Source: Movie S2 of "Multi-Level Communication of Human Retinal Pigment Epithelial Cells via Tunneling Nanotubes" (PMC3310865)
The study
The authors look for tunneling nanotubes (TNTs), thin membrane tubes joining separate cells, in the human retinal pigment epithelial cell line ARPE-19, and test what, if anything, can pass between cells joined by them.

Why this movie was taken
It is the calcium test. Live ARPE-19 cells, plated sparsely, were loaded with the calcium indicator dye Fura-2 AM. A pair of cells joined by a TNT was chosen by DIC; the tube may be hard to see in fluorescence. One cell, the lower one, was touched with a micropipette tip on a micromanipulator. Single panel, fluorescence only, with an upper and a lower cell. The caption links red colour to raised calcium; how the green and yellow shades map to calcium is not stated and no colour bar is shown. Images were taken about every 1.3 s; the printed clock runs 00:00 to 68:33, most likely seconds and hundredths. The exact moment of touching on this clock is not given. Scale bar 20 µm.

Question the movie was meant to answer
When one cell of a TNT-connected pair is touched, does calcium change in either cell, and if so when, where and for how long?

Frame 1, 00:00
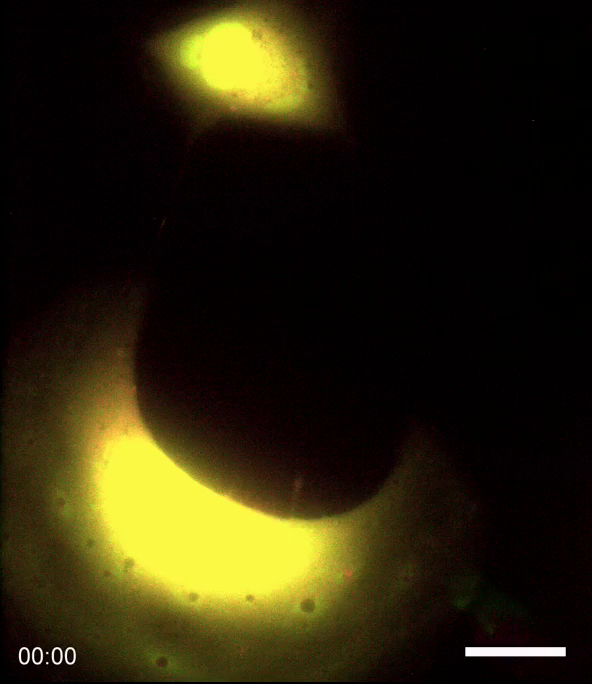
Two human retinal pigment epithelial cells sit apart on the substrate, so any signal between them must travel along a membrane tube or through the medium. Both have taken up Fura-2 AM, which cellular esterases cleave and trap in the cytosol. The upper cell is small and compact; the lower one is broadly spread, with a thick body, a thin dim lamella and a taut, concave free edge facing its neighbour. A faint wedge-shaped object, probably the micropipette tip, lies against the outer margin of the lower cell's arm farthest from its neighbour; the two Fura-2 exposures catch it in different places, so it is moving. A very faint thread with a small swelling runs from the upper cell toward the lower cell's nearest arm and may be the TNT, though this frame cannot show that it is open or continuous.

Resting cells generally hold cytosolic calcium near 100 nM by pumping it out or into the ER. Touch can open stretch-sensitive channels or trigger IP3-driven ER release; calcium, IP3 or depolarisation might then pass through the tube, while released ATP could bypass it.

Neither cell shows a clear, cell-wide high-calcium signal, so both are probably at rest. The thick cell bodies are near saturation, which reflects thickness and dye content and could hide modest calcium changes there; the thinner margins are more informative.

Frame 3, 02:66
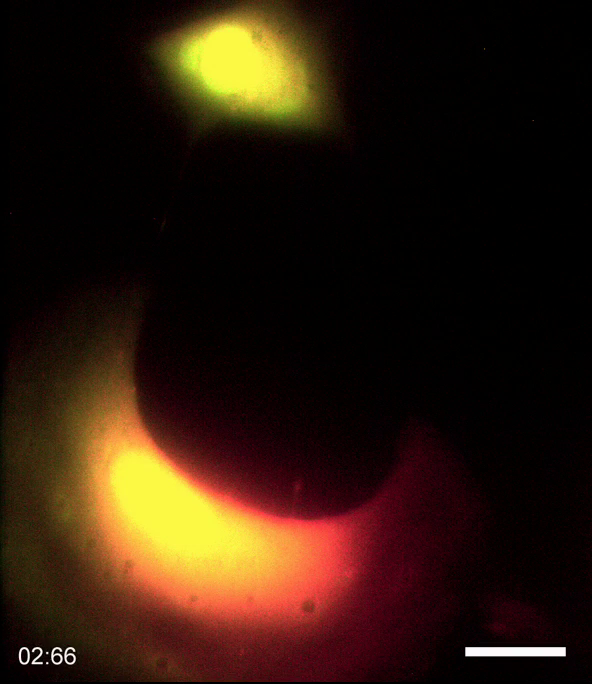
The lower cell has raised its cytosolic calcium, and the rise is travelling through it as a wave. The wedge-shaped object, probably the micropipette tip, meets the outer margin of the arm farthest from the thread between 00:00 and 01:33, and by 02:66 it is drawing away, so the touch was brief. By 01:33 the Fura-2 signal has turned to the high-calcium state throughout that arm and about 40 µm inward. By 02:66 the front lies some 70 µm from the touch, while the lamella and arm on the thread side lag behind. The cell's outline hardly changes, so this is a dye response rather than retraction.

The front moves roughly 25 µm/s. Buffered calcium diffuses too slowly for that, so IP3 and calcium-induced release from the ER probably relay it, perhaps after entry through stretch-activated channels, which ARPE-19 wave models also include [PMC4466493].

The upper cell shows no calcium rise. The wave has not clearly reached the arm nearest the thread, so a signal carried by the wave through the tube would not be expected yet.

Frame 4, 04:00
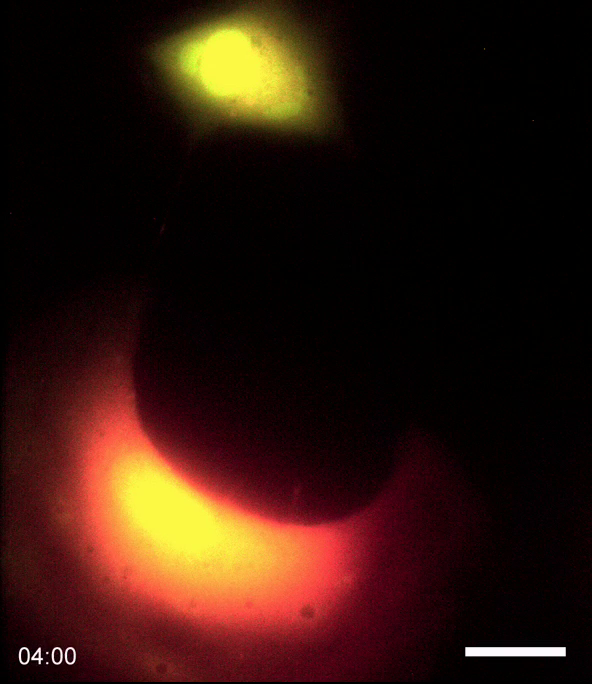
The lower cell's calcium wave has now crossed nearly the whole cell. The lamella and the arm nearest the thread, which lagged at 02:66, have turned to the high-calcium Fura-2 state, and only the outermost lamella still shows traces of the resting signal. The front covered at least 20 µm in 1.3 s without obvious weakening, which supports a relay by ER release, probably through IP3 receptors, over passive spread from the touch site. The first-responding arm remains high, so clearance by SERCA and plasma-membrane pumps has not yet visibly overtaken release and entry.

High calcium has now reached the arm to which the thread runs, so the possible TNT has a signal at its lower end. The upper cell shows no calcium rise. As the tip leaves, that cell and the swelling on the thread shift about 1 µm toward the lower cell, which itself stays put; drag in the medium or a pull on the thread could do this, and the movement between exposures explains a passing change of tone along the upper cell's margin. Diffusion of IP3 or calcium along some 30 µm of tube would probably take seconds or longer, so the absence of a rise does not yet argue against coupling.

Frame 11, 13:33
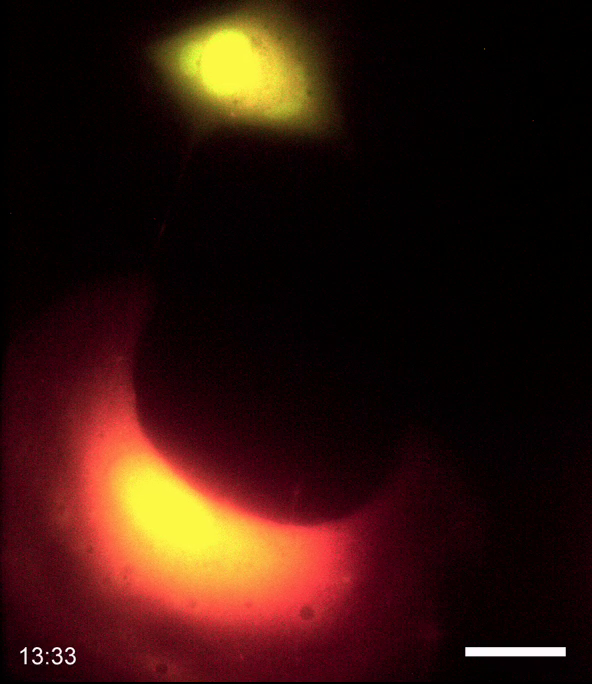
The lower cell has finished its calcium wave and now holds the rise. The last resting signal in its outermost lamella and thread-side arm converts to the high-calcium state by about 05:33-06:66, and most of the cell then changes little to 13:33. Such a plateau means release plus entry roughly balances removal; store-operated entry after ER emptying may help sustain it. The touched arm is the exception. It dims from about 04:00 without the resting signal returning, and from about 09:33 its margin begins to draw in at the contact point. Local contraction, adhesion loss or dye leak could explain this better than calcium recovery.

The thread itself now seems to respond. Its swelling, about 10 µm from the lower cell, loses much of its resting signal and gains high-calcium signal, and the thread's lower stretch brightens in the high-calcium state. The signals are faint, but they suggest dye-filled cytoplasm in which calcium rises after the lower cell's wave.

The upper cell still shows no clear rise some 9 s after high calcium reached the arm at the thread; a creep of about 5% of a full response is near the detection limit. ATP is not excluded by the wait: the touch was about 100 µm away, and at the diffusion coefficient used for ATP in an ARPE-19 model [PMC4466493] that distance takes about 10 s.

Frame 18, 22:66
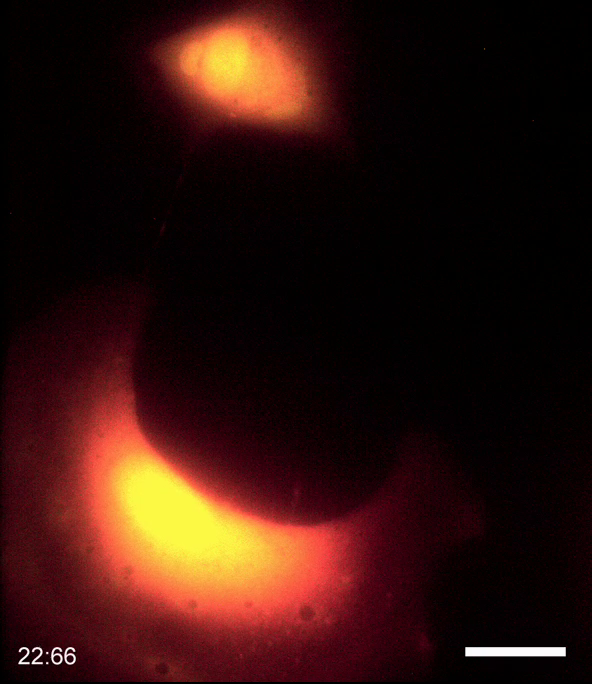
The upper cell has now raised its cytosolic calcium, starting about 12-14 s after high calcium reached the lower cell's thread-side arm and about 15-17 s after the touch. It still reads near rest at 16:00, is halfway up at about 19 s, and peaks at 21:33-22:66. The thread side and nearby interior lead the far margin by less than a second, which fits a signal arriving on the thread side, though thickness weakens that reading. The thread's middle and upper stretches brighten in the high-calcium signal around the same time, after its lower stretch.

A long wait followed by a rise over a few seconds suggests that a trigger built up to threshold, after which the cell's own IP3 receptors released ER calcium. Calcium or IP3 diffusing along some 30 µm of tube could plausibly take this long; estimates of IP3 mobility in intact cells differ about tenfold [PMC9941478]. ATP released at the touch site, about 100 µm away, could also arrive after some 10 s, so the delay alone does not choose between them.

The lower cell stays high in its body, but its outer lamella starts back toward rest from about 20:00, perhaps as pumps gain. At the touch site its margin has drawn in by several micrometres and turned concave between pointed corners, perhaps by calcium-driven contraction or loss of adhesion.

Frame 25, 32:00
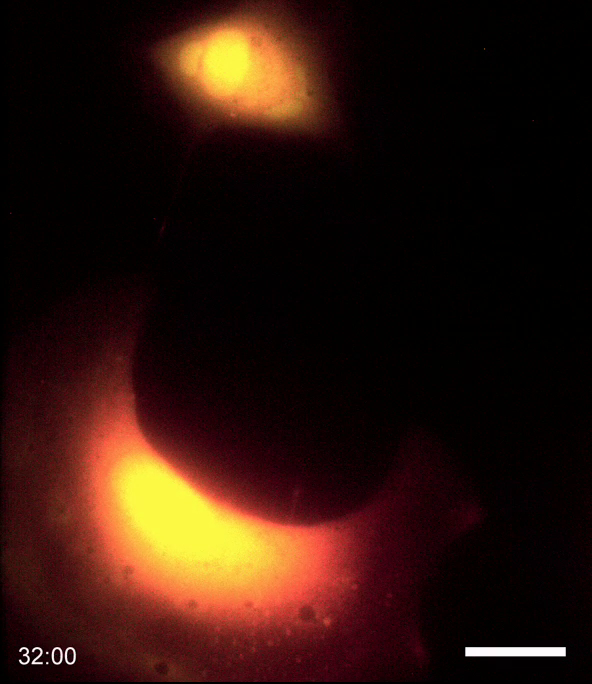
Both cells are now clearing calcium. The upper cell's plateau lasts until about 25:33. Fura-2 then starts shifting back, clearly by 29:33, and by 32:00 its ratio has fallen about halfway. SERCA and plasma-membrane pumps are probably overtaking release as IP3 is degraded and its receptors close.

The lower cell falls over the same seconds, but unevenly. Its outer lamella, which held its plateau far longer, has lost nearly two-thirds of its ratio rise by 32:00, while the flank and free edge keep more than half and the touched arm stays high. Direct mechanical stimulation probably gave the cell a longer-lasting release or entry, and once that ends, thin regions clear at a rate similar to the upper cell's.

Because the lower cell's thread-side regions are also declining, the upper cell's fall could reflect a self-limited ER release, a fading supply through the TNT, or a transient response to ATP. The regional differences make a field-wide dye or illumination drift an unlikely cause.

Bright puncta also emerge in the lower cell's lamella near the touched arm and keep sharpening. They may be dye-loaded organelles uncovered as cytosolic signal falls or the cell thins, or vesicles linked to membrane repair.

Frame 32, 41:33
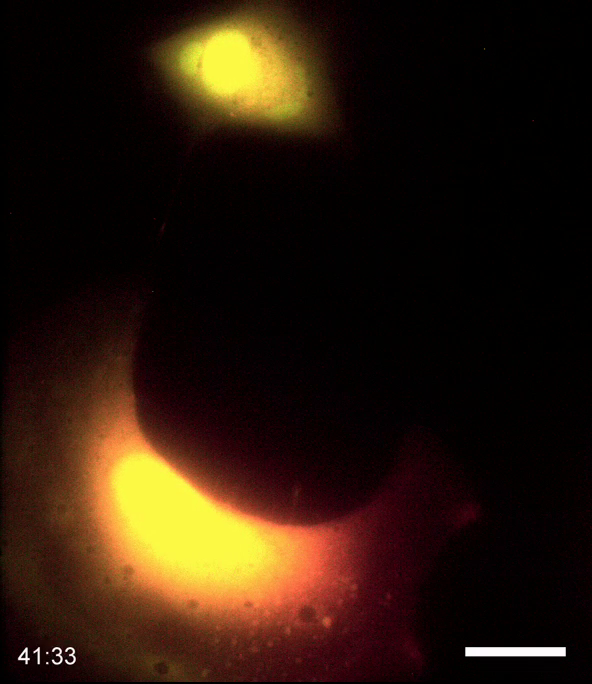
Both cells are now well into lowering their calcium. The upper cell moves steadily back toward the resting Fura-2 state, and by about 38:66-41:33 its margins look close to rest, a little over 20 s after its rise began. Its interior lags slightly, perhaps because thicker, ER-rich cytoplasm clears more slowly.

The lower cell's recovery is spatially graded. By 41:33 its outer lamella has lost almost 90% of its ratio rise, much as the upper cell has, although from a higher peak. The flank and free edge, which reach the halfway point about 8 s after the lamella, still keep about a quarter, and the first-responding arm still reads high. Pumps are probably winning away from the touch site, while lingering calcium entry or slight membrane damage may hold calcium up near it. The saturated core widens as the resting signal returns, so this is not a new rise. The swelling on the thread also begins to regain its resting signal.

With calcium falling at both ends of the possible TNT, and no second rise in the upper cell, a single transient response still fits best. Recovery alone cannot separate tube transfer from ATP.

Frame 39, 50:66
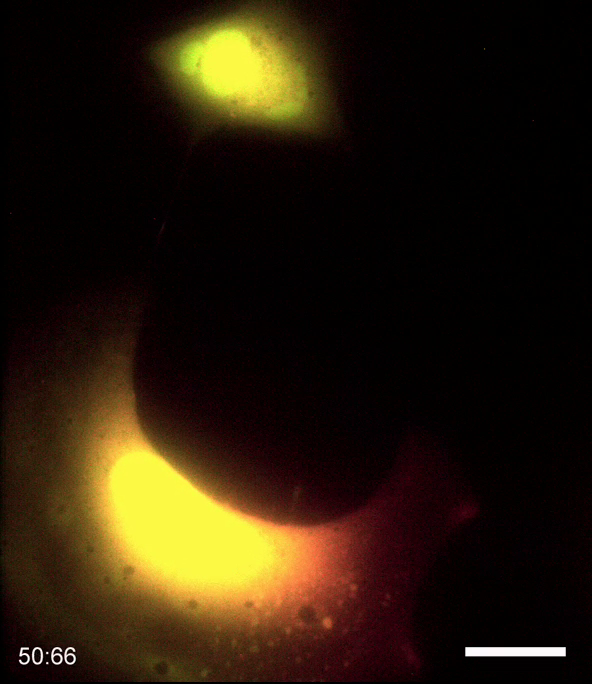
The lower cell's recovery is moving inward toward the touch site, while the upper cell completes the slow tail of its own. In the lower cell, Fura-2 shifts steadily back toward rest through the thread-side arm, the outer lamella and now the rim of the thick body on that side, and the saturated core widens a little more. The first-responding arm barely changes and still reads high nearly 50 s after its rise.

With its large surface for its volume, that thin arm should clear quickly if pumps alone set the pace. Its lag therefore favours continued calcium entry, perhaps through stretched or slightly damaged membrane, although dye loss there could make its reading unreliable.

The upper cell drifts only slightly further, its interior nearing the resting state its margins had already reached. It shows no second rise despite its neighbour's prolonged signal, so any remaining leak through the possible TNT is too weak to retrigger release, or its IP3 receptors are still refractory.

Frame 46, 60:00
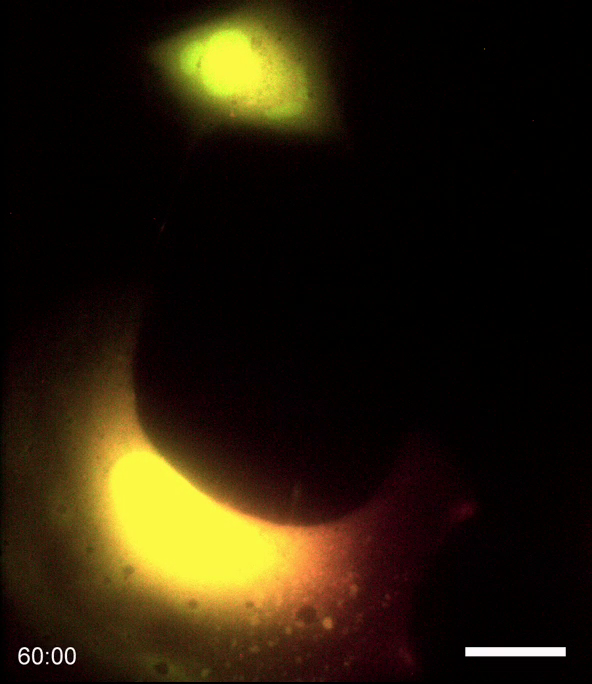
The lower cell is still pumping its calcium down, but slowly. Fura-2 drifts a little further toward rest through the outer lamella, the thread-side arm and the flank of the body. The saturated core also widens slightly toward the first-responding arm, so the recovery is edging toward the probable touch site. There are no new waves or oscillations, which suggests a single release with a long tail rather than repeated ER cycling.

The first-responding arm dims slightly without a clear return of the resting signal. Falling calcium should make the resting signal grow as the high-calcium signal shrinks, so this dimming alone does not show recovery. Dye leaking through touch-damaged membrane, bleaching or thinning could all contribute, and calcium there probably remains raised.

The upper cell is close to its resting state, changing only slightly about 40 s after its rise began. It still shows no second response, although part of its neighbour remains high. Any continuing transfer through the possible TNT is therefore below what its own pumps can handle.

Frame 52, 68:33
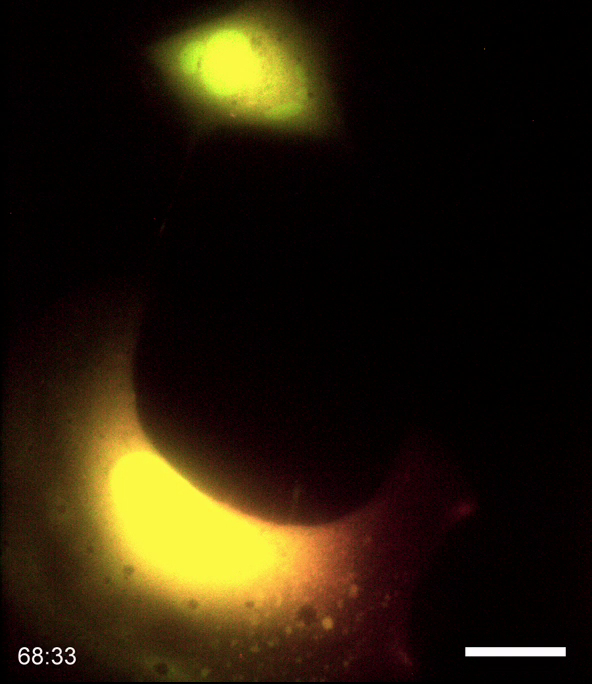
Neither cell changes clearly over these last 8 s. The lower cell's outer lamella is almost back to its resting Fura-2 ratio and the flank is close behind, while the thread-side arm is only partly back and the first-responding arm still reads high. That arm has also lost nearly half its total dye signal since the wave, far more than the lamella, so thinning or dye leak has accompanied the prolonged rise. Slow calcium entry, probably near the touch site, may nearly balance the pumps there.

The upper cell stays near rest with no second rise, so its response was a single transient: it began about 12-14 s after high calcium reached the lower cell's thread-side arm and had largely reversed some 20 s later. The faint thread is still there, and its swelling has regained much of its resting signal, so recovery does not require the link to have broken.

The delay, and a calcium rise in the thread's swelling before the upper cell responded, fit a small trigger such as calcium or IP3 crossing a TNT and releasing the upper cell's own stores. Released ATP remains possible, because diffusion from the touch site could take a similar time. An unconnected neighbour, the control used for neuron-astrocyte nanotubes [PMC3469499], or ATP breakdown with apyrase would help separate them.

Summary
A touched retinal pigment epithelial cell raises its calcium, and its distant neighbour follows after a delay. A wedge-shaped object, probably the micropipette tip, meets the lower cell's far arm between 00:00 and 01:33 and is gone by 04:00. The rise crosses the cell at roughly 25 µm/s, reaching the arm at the thread by 04:00 and finishing by 05:33-06:66. That speed suggests IP3 and calcium relaying release from the ER.

From about 04:00 the swelling on the thread also shifts toward the high-calcium state. The upper cell reads near rest until 16:00, is halfway up at about 19 s, peaks at 21:33-22:66 and holds until about 25:33. It is clearly declining by 29:33, half recovered at 32:00, and near rest by 38:66-41:33.

The lower cell recovers from its outer lamella inward: the lamella starts back at about 20:00, is halfway at about 28:00 and almost at rest by 50:66, but the touched arm still reads high at 68:33. Pumps probably clear calcium in both cells, while continued entry may sustain it near the touch. A small trigger passing through a TNT, followed by the upper cell's own ER release, fits this sequence but is inferred.

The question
Calcium rises in both cells. The lower cell responds from its touched arm by 01:33, nearly throughout by 04:00, and remains raised around that arm at 68:33. The upper cell still reads near rest at 16:00, about 15 s after the touch, responds throughout between 18:66 and 21:33, and is largely recovered a little over 20 s after onset.

The movie answers whether, when and where clearly, but duration only partly: the touched arm outlasts the recording, and saturated cell bodies hide changes. The frames at 00:00-04:00, 16:00-21:33 and 32:00-41:33 are decisive. The early change in the thread favours a signal inside it, but it is faint, and the delay does not exclude ATP: diffusion over the 100 µm from the touch site takes about 10 s at the coefficient used in an ARPE-19 model [PMC4466493]. There is no unconnected cell for comparison.

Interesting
1. The lower cell's margin draws in exactly where it was touched. It starts at about 09:33, after the calcium rise, moves several micrometres by 20:00 and ends concave between pointed corners. Calcium-driven myosin contraction or calpain cutting adhesions could cause this, as could damage from the pipette, which has already left. I am confident of the shape change and its timing, but not its cause. Membrane-marker imaging with blebbistatin or a calpain inhibitor would test this.

2. Bright puncta emerge near that arm and across the adjoining lamella from about 22:66, sharpen until about 36:00 and persist. They may be dye-loaded organelles revealed as cytosolic dye leaks or the cell thins, or vesicles involved in membrane repair. I am confident they appear, unsure what they are. Lysosome or mitochondrial markers, propidium iodide and calcium-independent Fura-2 excitation would help.

3. The swelling on the thread stays in place but carries Fura-2 whose signal turns to the high-calcium state before the upper cell responds and later turns back. The thread's lower stretch brightens before its middle and upper stretches. This suggests dye-filled cytoplasm carrying a calcium rise upward; confidence is moderate for the swelling and low for the order, because the signal is dim. It does not show that both ends are open. Faster, more sensitive imaging of the tube, laser cutting and electron microscopy could decide.

